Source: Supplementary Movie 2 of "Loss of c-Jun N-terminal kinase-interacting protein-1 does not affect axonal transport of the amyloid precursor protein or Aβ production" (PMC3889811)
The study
The authors treat cultured rat embryonic cortical neurons with siRNAs against the scaffold protein JIP1, which can bind both the amyloid precursor protein (APP) and kinesin-1 light chain, and test what role JIP1 has in APP movement through axons and in APP processing.

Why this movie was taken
It is one of the live recordings of APP tagged with EGFP (bright signal on a dark background) in an axon. Neurons received control or JIP1 siRNA at day 4 in culture for 96 h, were transfected with APP-EGFP on day 7 and were filmed on day 8 at 37°C; cells with low expression were chosen. The file has no descriptive caption; from file order it is probably the JIP1 siRNA neuron, with the control in Movie 1, but this is not certain. Single panel, widefield fluorescence, 100× objective, one frame per second for 2 min (121 frames). No scale bar or clock is visible, and the direction of the cell body is not marked.

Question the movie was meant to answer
How do APP-EGFP particles behave along the axon over time, in which directions do they move, if at all, and how fast?

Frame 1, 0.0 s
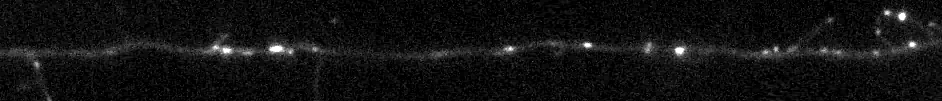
This axon is a delivery line for APP, a transmembrane protein that enters the secretory pathway in the cell body and leaves the Golgi in small carriers. In other work on neurons, kinesin-1 hauls these carriers outward along axonal microtubules at up to several micrometres per second, while dynein brings endosomes and other APP-containing organelles back, often with pauses and reversals. JIP1 can bind both APP and kinesin-1 light chain, so it could couple cargo to motor and perhaps regulate the motor's activity. If this is the JIP1-depleted neuron, as the file order suggests, the movie asks whether APP carriers still run, which way and how fast.

At this moment APP-EGFP is already spread along the axon, about a day after transfection. It is concentrated in discrete puncta of very unequal brightness, over a faint continuous signal that probably combines axonal surface APP with carriers too dim to resolve. Thin side processes, some carrying puncta, meet or cross the axon. The small, dim puncta could be single transport carriers; the brightest are more likely clusters, larger endosomes or lysosomes, or cargo held in swellings. One frame cannot tell moving from parked cargo, and without the cell body marked, anterograde and retrograde cannot be assigned.

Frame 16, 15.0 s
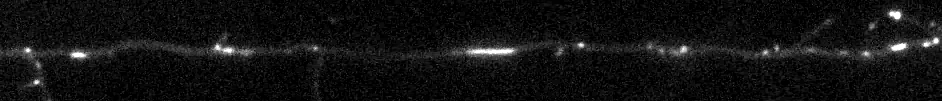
Motors are carrying APP quickly along this axon, and the clear long runs all go the same way. One long, bright carrier enters the near end within the first 2 s and crosses about half the visible axon by 15 s at nearly constant speed, without a visible stop. A second, ahead of it, starts as a bright spot and covers even more ground. This corrects the earlier note: brightness did not mean parked cargo.

Steady, directed travel rules out diffusion and suggests sustained microtubule motor activity. The shared direction is probably anterograde and kinesin-1-driven, but cell-body position is unknown and absolute speed needs a scale. The second carrier is less than half as long as the first though it moves slightly faster, so travel during the exposure cannot explain the long shape. The first is more likely a membrane tubule or a tight train of vesicles.

APP also enters the first side process, so it is a true branch: between 5 and 8 s an elongated carrier bends off the axon at the junction and runs out along it. Other APP puncta stay put, notably a pair beside a side process, while one creeps forward through about 12 s. If this is the JIP1-depleted neuron, fast runs persist despite knockdown, which might be incomplete.

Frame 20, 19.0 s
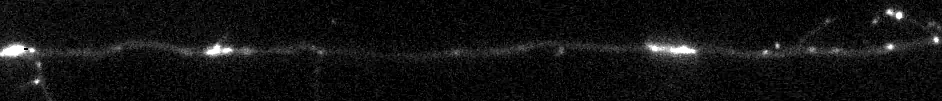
Motors keep moving APP the same way along this axon, but at different speeds. The long, bright carrier advances steadily and overtakes a small one travelling at about half its pace, reaching the parked cargo ahead by 19 s. Behind it, another carrier speeds up from about 17 s and meets the stationary pair at the side process, so overlap there need not mean fusion. Near the far end, a punctum that had barely moved starts forward after 18 s, indicating that parked cargo can be re-engaged. A very bright carrier enters from the near end.

Different speeds on one axon probably reflect differences in motor number, activity or drag. The smaller moving punctum stays nearly round despite clear travel, which again favours a truly elongated carrier over exposure smear for the long one. No clear long run goes the opposite way.

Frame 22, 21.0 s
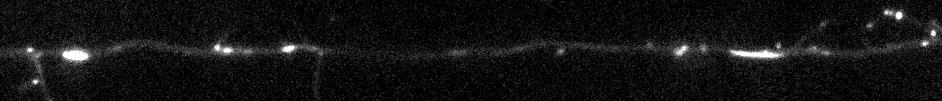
Motors carry three APP carriers the same way at nearly the same speed, though they differ greatly in length and brightness. The brightest, now fully in view, passes the junction with the first side process and leaves a small parked punctum behind. The next has pulled clear of the stationary pair, which remains in place, so their overlap was probably passing rather than fusion. The long carrier likewise leaves smaller puncta behind, probably including the slower one it overtook.

Because compact carriers travel as fast as the long one, blur from motion cannot account for its length; it is more likely a tubule, though several closely spaced vesicles remain possible. The matched speeds also suggest that cargo size hardly limits these motors. The earlier punctum near the far end keeps advancing, so it has rejoined transport. In contrast, a dim punctum beyond the oblique process has been moving slowly backward since about 18 s, at roughly a tenth of the fast pace, so a little APP already travels against the main flow. The first side process brightens briefly at 20 s, but whether a carrier moved along it is unclear.

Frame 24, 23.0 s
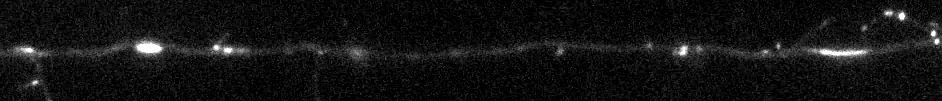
Motors keep all three APP carriers running the same way, but their speeds diverge. The brightest speeds up, covering about half again as much axon in the second half of the interval, while the long one holds a steady pace. The close match in speed noted earlier was therefore only momentary. Varying numbers of engaged motors, or local drag, could explain this. The long carrier keeps its length and bends with the axon, which further favours a tubule over blur. It leaves a small parked punctum near the oblique side process.

The middle carrier reaches the next side-process junction at 22 s and is probably the dim, diffuse spot beyond it on the main axon at 23 s. Its abrupt fading and spreading look more like loss of focus than cargo dispersal. The stationary pair stays put. At the first junction, the parked punctum lengthens at 23 s; another carrier may be arriving there. The far-end punctum advances until 22 s but not clearly afterwards.

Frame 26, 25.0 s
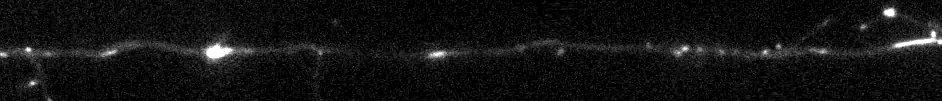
Motors deliver a steady convoy of APP carriers the same way. The elongated spot at the first junction resolves into two: a punctum that stays parked and a new carrier that pulls ahead at about the speed of the fast ones, confirming the suspected arrival. Another spot appears at the near end by 25 s. The brightest carrier covers clearly less axon in the second half of the interval, just as it meets the stationary pair; local crowding or fewer engaged motors could slow it, but one step cannot show that.

The middle carrier sharpens again by 25 s while running fast, supporting defocus rather than dispersal. The long tubule reaches the far end with its length largely kept. The slower carrier it overtook is probably the faint spot now leaving the parked cluster at about half the tubule's pace.

On the side process near the far end, one of two bright puncta moves back toward the other until they are unresolved. Overlap alone does not show fusion, and polarity there is unknown.

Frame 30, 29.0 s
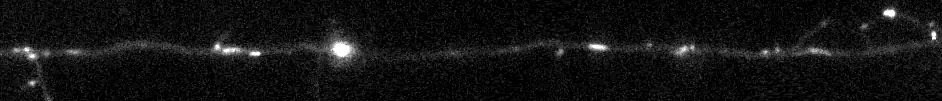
Motors keep the APP convoy running the same way, with the brightest carrier now the slowest of its fast members. It leaves the stationary pair behind and holds a steady pace, while the middle carrier runs about a third faster and widens the gap. The follower behind speeds up after 26 s and passes the same pair without pausing, emerging ahead by 29 s. That argues against a fixed obstacle there as the cause of the bright carrier's slowing; drag from a larger cargo, or fewer active motors, is more likely, so the earlier suggestion that size hardly matters is weakened.

The tubule leaves the field by 27 s. The slower carrier it overtook passes parked puncta at uneven speed and reaches another by 29 s, where the two cannot be separated. At the near end, a punctum only creeps to the first junction, at roughly a fifth of the fast pace. Two dim puncta on the far half of the axon drift slowly backward while their neighbours stay fixed, so weak return movement runs under the convoy.

The bright carrier's rounded halo at 29 s, just past the next junction where the middle carrier blurred earlier, probably reflects defocus rather than remodelling.

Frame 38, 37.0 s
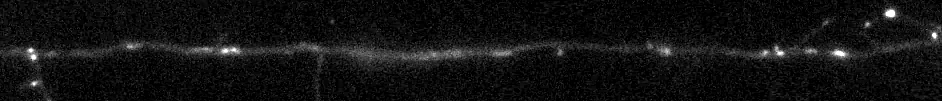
The axon's brightest APP carrier stops and gives up its cargo to the axon around it. It makes one more long step by 30 s, still rounded by defocus, then slows sharply at 31 s, halts at 32 s and is gone as a discrete particle by 33 s. As it fades, a glow spreads from it in both directions, covering about an eighth of the visible axon by 33 s and then slowly evening out and widening. The summed signal in that stretch does not fall as the particle vanishes, and the glow is nearly as narrow as the axon, so APP-EGFP has redistributed rather than left focus. Fusion with the plasma membrane followed by lateral diffusion is a leading explanation. Rupture, breakup into many small vesicles or release of EGFP-bearing fragments could also do this, and a soluble fragment would best suit the rapid first spread. The process at that junction becomes about a third brighter, so it is probably continuous with the axon.

Transport continues: a spot emerges from the glow at 36–37 s at fast pace, probably the follower or a later carrier. The middle carrier slows at the parked cluster, then leaves at about two-thirds of its former speed. A punctum moves away from the axon along the first side process, while another advances slowly along the axon beyond that junction. Just past the junction, a dim punctum creeps backward toward it.

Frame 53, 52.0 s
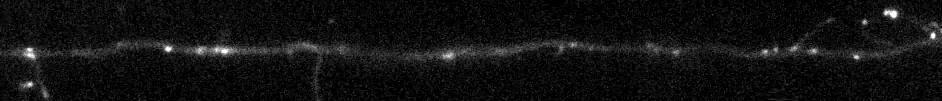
Motors still move most APP the same way along this axon, but traffic now splits into fast and slow carriers, and one turns back. The middle carrier reaches the far end by about 40 s. The spot that left the glow follows at a similar or greater pace, crossing the last parked punctum at 44 s and leaving it in place. A compact carrier leaves the first junction after 42 s, just as one punctum parked there disappears, so it has probably been re-engaged. It runs at about a third of the fast pace, with a one-second stall near 48 s, perhaps with fewer active motors or more drag.

Near the base of the oblique process, a small carrier goes forward until 38 s, then reverses and travels back past a parked punctum until 45 s, at about an eighth of the fast pace, before turning forward again. Opposing motors probably share this cargo; dynein would drive the return if the main flow is anterograde.

The glow keeps fading as it spreads along the axon. Within it, a diffuse hump creeps forward and sharpens into a dimmer, compact spot by 47–52 s, so part of the brightest carrier may have survived, although a separate slow carrier is possible. On the far side process, the merged bright puncta separate, arguing against fusion, and a smaller one approaches them, then reverses.

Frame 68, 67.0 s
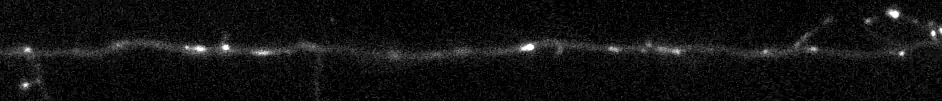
Motors keep feeding APP carriers along the axon in the same direction, and the dim, compact spot that crept out of the glow regains a motile state. It barely advances until 62 s, then moves about three times faster and becomes a bright, compact carrier by 67 s. Renewed motor engagement and a return to focus would explain this. A fast carrier overlaps it at 64 s and runs on ahead by 65 s, so some cargo exchange cannot be excluded. Another carrier, sharp at the second junction at 62 s, is probably the diffuse spot just beyond it at 64 s. That spot stays a discrete blob, so local defocus explains it; the earlier glow, which spread along the axon and has now largely faded, was a different event.

A small carrier overtakes the slow one between 57 and 60 s and keeps running, so the slow one was not held by a complete blockage; it may have used a different microtubule or engaged fewer motors. The compact carrier slows as it reaches the stationary pair at 54–58 s, then leaves by 60 s close to a faster one. The first member of the pair brightens clearly during the visit and stays bright, so it may have gained cargo. Near the far end, a moving punctum stops by 57 s and remains parked.

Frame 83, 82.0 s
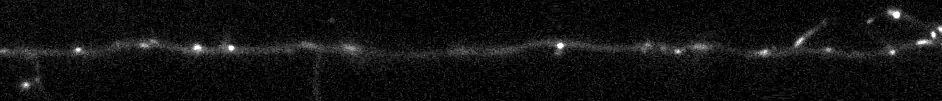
Motors keep the fast runs going one way, while one carrier loses its drive. The spot that was diffuse beyond the second junction sharpens, slows from about 72 s, and by 77 s parks beside a short, dim spur. A longer carrier then runs past it without stopping, so this is probably local capture, motor detachment or a microtubule end, rather than an axon-wide block. That long carrier blurred just past the second junction at 70 s and sharpened again; the next one blurs there at 82 s. These carriers pass through intact and leave no lasting glow, so the axon probably dips out of focus there, which does not account for the spread seen at 31–33 s.

Beyond the spur, a small carrier runs backward from 67 to 70 s, then turns and goes forward again, so cargo on this axon can switch direction. At the first junction, the parked punctum sets off between 76 and 77 s, then stops by 80 s as a faster carrier leaves it behind. A bright carrier appears at the base of the oblique process by 70 s and lingers slightly along it; its origin is unclear. The parked punctum near the far end shifts slightly backward around 74 s, perhaps by dynein or by tether movement.

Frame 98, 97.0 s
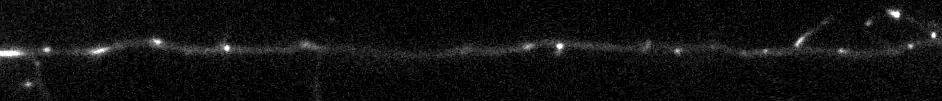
Motors now carry some APP backward in longer runs, so transport on this axon is clearly two-way. The punctum that stopped past the first junction returns most of the way to it in steps, at 82–84 s and 88–90 s. Farther along, the first member of the stationary pair stays put as a forward carrier passes, then from about 90 s travels back to the crest of the preceding bend, slowing by 95 s and leaving its partner behind. It moves at roughly a sixth of the fast forward pace. Dynein is the likely motor if the main flow is anterograde.

Forward delivery continues at mixed speeds: the leading carrier nearly stops around 85–86 s, speeds up and passes the parked cargo by the dim spur, while the next follows at roughly two-thirds of its pace.

At 85–88 s a long, bright tubule enters from the near end, bends continuously into the first side process and runs outward along it, its tail leaving last. This repeats the turn seen at 5–8 s, so motors deliver APP into this branch as well as along the main axon. Another bright, elongated carrier appears at the near end at 97 s.

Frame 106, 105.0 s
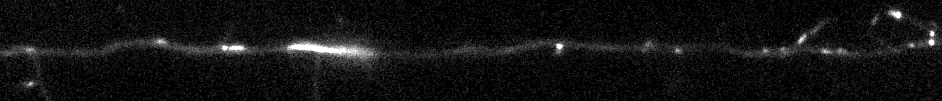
Motors haul the largest APP carrier so far along the axon in the main direction without stopping. It is more than 1.5 times as long as the distance it covers per second and keeps almost constant length as it slows by about a quarter, so exposure blur cannot account for its shape. A tubule bending with the axon is the best reading, though a tight train of vesicles is possible. Its leading end blurs just past the second junction while its rear stays sharp, which strongly supports a local dip out of focus there.

The smaller carrier ahead matched its early pace, but from 100 s halts beside the remaining member of the stationary pair and stays there after the tubule passes, suggesting local capture or motor detachment rather than blockage. The former partner, which had run backward, stays parked at the crest of the bend behind. Another carrier passes several parked puncta farther along. Near the first junction, a punctum steps backward between 100 and 101 s, then parks, adding another short reverse run, probably dynein-driven if the main flow is anterograde.

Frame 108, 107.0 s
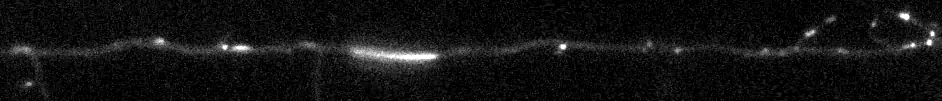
Motors carry the large APP tubule forward at an even pace, and it keeps its length, now nearly three times the distance it covers per second. This makes a true tubule, or a tightly coupled vesicle train, still more likely than exposure blur. The soft zone just past the second junction passes from the tubule's front at 105 s to its rear at 107 s, while the front sharpens. The blur therefore belongs to that stretch of axon, and this carrier moves through it intact, without the spreading glow that the brightest carrier left there at 31–33 s.

Farther along, a small carrier runs about a quarter faster, passes one parked punctum and overlaps another by 107 s, with fusion unresolved. Smaller cargo may meet less drag, or simply have different active motors.

The elongated carrier halted beside the remaining member of the stationary pair nudges forward by 107 s, perhaps beginning to re-engage. On the oblique process, a bright punctum creeps away from the axon at about a fifth of the tubule's pace.

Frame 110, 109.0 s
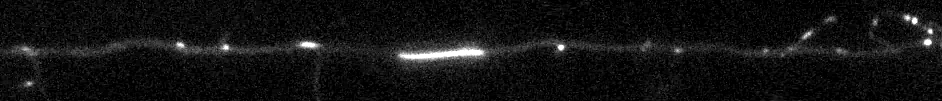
Motors re-engage the elongated carrier that had halted beside the stationary pair's remaining member. The nudge at 107 s becomes a full run: the carrier covers more axon per second than the tubule, reaches the second junction by 109 s, and leaves a parked punctum behind. Its arrest was therefore brief and reversible, which fits temporary motor detachment, inhibition or tethering.

The large tubule keeps an even pace, and its length is now over three times the distance it covers per second. It turns sharp end to end as it leaves the soft zone, so its APP load came through intact.

The small carrier that overlapped a parked punctum near the far end probably emerges beyond it at 108 s, and the parked punctum itself is gone from its place by 109 s, so the encounter did not trap either for long. The punctum that had run backward from the pair now steps forward again and stops short of its old place, so one cargo can switch direction. On the far side process, an elongated spot resolves into two puncta, so they were close neighbours. The outward creep on the oblique process does not continue.

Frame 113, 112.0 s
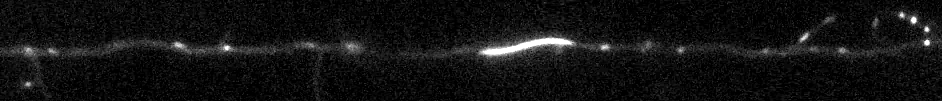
Motors abruptly speed up the large APP tubule. It advances at about three-quarters of its earlier pace until 111 s, with its dim rear tip lagging slightly, then covers about two and a half times as much axon in the last second. A smaller carrier ahead makes no such jump, so a missed frame is unlikely. The tubule's length changes little and it bends along the axon, so the whole structure moves together as a tubule or tightly linked vesicle train. More engaged motors, or release from a tether or local drag, could explain the burst. Large size does not prevent high speed.

That smaller carrier is the one that parked by the dim spur at about 77 s: it sets off at 110 s after some 33 s at rest, before the tubule arrives, and leaves only the spur's faint signal behind. Long-parked APP can therefore rejoin transport.

The re-engaged carrier blurs just past the second junction, slows, and barely moves by 112 s, suggesting a renewed pause in the defocused stretch. Another carrier enters from the near end and passes the first junction, so supply in the main direction continues.

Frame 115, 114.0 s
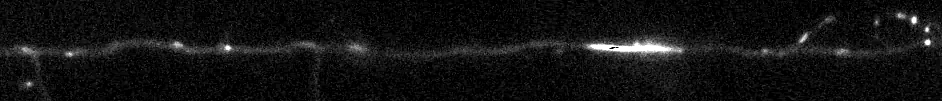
Motors keep the large APP tubule at its new high pace. It covers about as much axon in each of these two seconds as in the burst just before, so that burst was a lasting change of speed, as more engaged motors or release from a tether would produce. Its rear advances less than its front in the first second and catches up in the next, so the body lengthens by roughly a tenth and shortens again. That could be slight stretching of an elastic membrane tubule, but it is near the measurement limit.

The tubule catches the small carrier ahead, and by 114 s it also lies over two puncta beyond, so mixing or fusion cannot be judged beneath its saturated signal. The dim punctum left behind it stays parked, so passage did not sweep that cargo along.

The carrier just past the first junction moves forward steadily at about a sixth of the tubule's pace, while the defocused one past the second junction stays paused. Fast, slow and halted APP thus share one axon.

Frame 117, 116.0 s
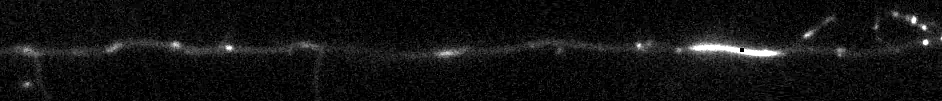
Motors re-engage the APP carrier that had paused past the second junction. It covers nearly as much axon per second as the large tubule between 114 and 116 s, and sharpens as it leaves the defocused stretch. Its second halt was therefore also brief and reversible, fitting temporary motor inhibition or tethering rather than permanent loss of motors.

The tubule sustains its fast run with nearly constant length and bends along the axon as one body. Behind it, a close pair of puncta and a third, dimmer one reappear where its saturated signal had covered them. The dimmer two match cargo parked there before, left in place, so wholesale merging is unlikely, though small exchange cannot be excluded. The brighter one of the close pair is new at that spot and is probably the small carrier the tubule caught, which has stopped again and been overtaken.

Near the first junction, the slow carrier roughly doubles its pace in the last second, perhaps by engaging more motors. The re-engaged carrier, the tubule and the slow carrier all move in the main direction.

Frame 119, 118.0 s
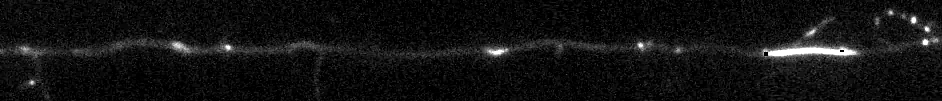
Motors keep the large APP tubule running in the main direction. It has eased by about a fifth since 115 s but still travels about twice as fast as just before the burst at 111 s, with front and rear covering about the same distance. It stays one bending body and leaves no bright trail on the axon behind it, so little APP is being shed. The dark specks within it are probably saturation or encoding artefacts, not gaps in the cargo. The three puncta it uncovered earlier stay in place, including the brighter one that is probably the small carrier it caught, now halted.

The re-engaged carrier runs at nearly the tubule's pace until 117 s, then covers less than a third of that distance in the next second. This looks like another start-stop transition, though one step cannot establish a pause. Conversely, the formerly slow carrier past the first junction now moves almost as fast as the tubule. By 118 s it reaches the punctum that had earlier run back from the stationary pair, where overlap cannot show fusion. Individual carriers therefore switch between slow and fast travel, probably through changing motor engagement.

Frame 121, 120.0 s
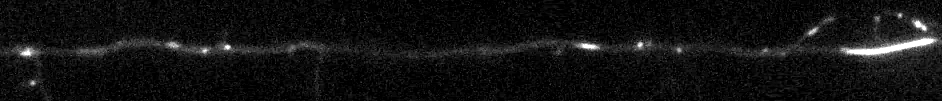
Motors carry the large APP tubule to the far end of the visible axon at nearly the pace of the previous seconds, so the faster state that began near 111 s, though slightly eased, lasts to the end of the movie. It still bends as one body. It uncovers a dim punctum near the base of the oblique process in the place where one has been parked since the start, so its passage did not sweep that cargo along.

The re-engaged carrier's slowing at 118 s lasted only about one second. It regains speed, and in the last second covers about a third more axon than the tubule. The carrier that overlapped the punctum left from the stationary pair separates by 119 s, leaving it in place, then halts between it and its former partner. This argues against full fusion and shows another start-stop switch.

Fast runs in one main direction therefore coexist with pauses and short reversals. If this is the JIP1-depleted neuron, knockdown did not abolish fast transport, but judging any reduction requires the control and more axons.

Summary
Motors carry APP along this axon as a mixed convoy of small puncta and long carriers. In other neurons, kinesin-1 drives outward APP runs and dynein drives returns; neither motor is identified here. From 0 to 27 s, several carriers, including a long one, run the same way, passing slower or parked APP. At 31–33 s the brightest carrier slows, stops and gives way to a glow that spreads both ways along the axon and fades over tens of seconds. Other carriers blur in the same stretch (64–82 s, 105–109 s) but pass through intact, so defocus explains their blurring and not the glow. Membrane fusion, rupture or release of EGFP-bearing fragments could. Fast and slow carriers share the axon throughout, and many stop or restart; one parked for about 33 s leaves again at 110 s. Slow backward movement occurs at 18–27, 38–45, 67–70, 82–95 and 100–101 s, and some cargoes turn forward again. Tubule-like carriers enter the first side branch at 5–8 and 85–88 s. An exceptionally large one crosses the main axon from about 97 s, speeds up abruptly near 111 s and reaches the far end at 120 s. Individual cargoes thus change motor engagement, drag or tethering, while delivery continues in one main direction.

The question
The movie answers this partly. The main direction is clear: long, fast runs all go one way (0–25 s, 109–120 s). Reverse runs recur, but each covers no more than about 4% of the visible axon, at roughly a tenth to a sixth of the fast forward pace. Other puncta stay parked. Fast carriers cover roughly 4% of the visible axon per second: one crosses about half of it by 15 s, and the large tubule's front covers about half between 109 and 120 s. Slower carriers move at half that pace or less. Absolute speed needs a scale, and anterograde versus retrograde needs the cell-body position. Anterograde is probable for the main flow, because APP-EGFP in rodent cortical neurons moves mainly anterogradely, and about twice as fast that way (PMC6896704). The companion Movie 1, in the same frame format, shows the same main direction with slower carriers (about 2–3% of the field per second) and longer reverse runs. Neither file states its siRNA and each shows one axon, so no effect of JIP1 can be read from the pair. If this is the JIP1-depleted neuron, fast transport persists.

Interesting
1. The brightest carrier stops and its signal spreads along the axon at 31–33 s without a fall in the total. The redistribution is clear; membrane fusion is one explanation, and rupture or release of a soluble EGFP-bearing fragment another. A pH-sensitive tag on APP's outer domain, with EGFP on the cytoplasmic end, would separate them.

2. The large carrier more than doubles its pace near 111 s, then eases slightly but stays fast to 120 s without visibly shedding APP. This could mean more engaged motors or release from a tether. The speed change is clear; the cause is not. Imaging APP with tagged kinesin at higher frame rates, with super-resolution to separate a tubule from a vesicle train, would test it.

3. Carriers halt beside resident puncta or a short spur and then leave (77–110 s, 100–109 s, 118–120 s), while others pass. These may be local capture sites or microtubule ends. I am moderately sure that pausing recurs there. Labelling growing microtubule ends, lysosomes and presynaptic markers, and mapping pauses across axons, would help.

4. Long carriers twice turn from the axon into the first side process and run outward (5–8 s, 85–88 s), while others go straight on, so APP is routed between branches. Faster imaging, with a cell fill and microtubule marker, could measure branch choice with and without JIP1.

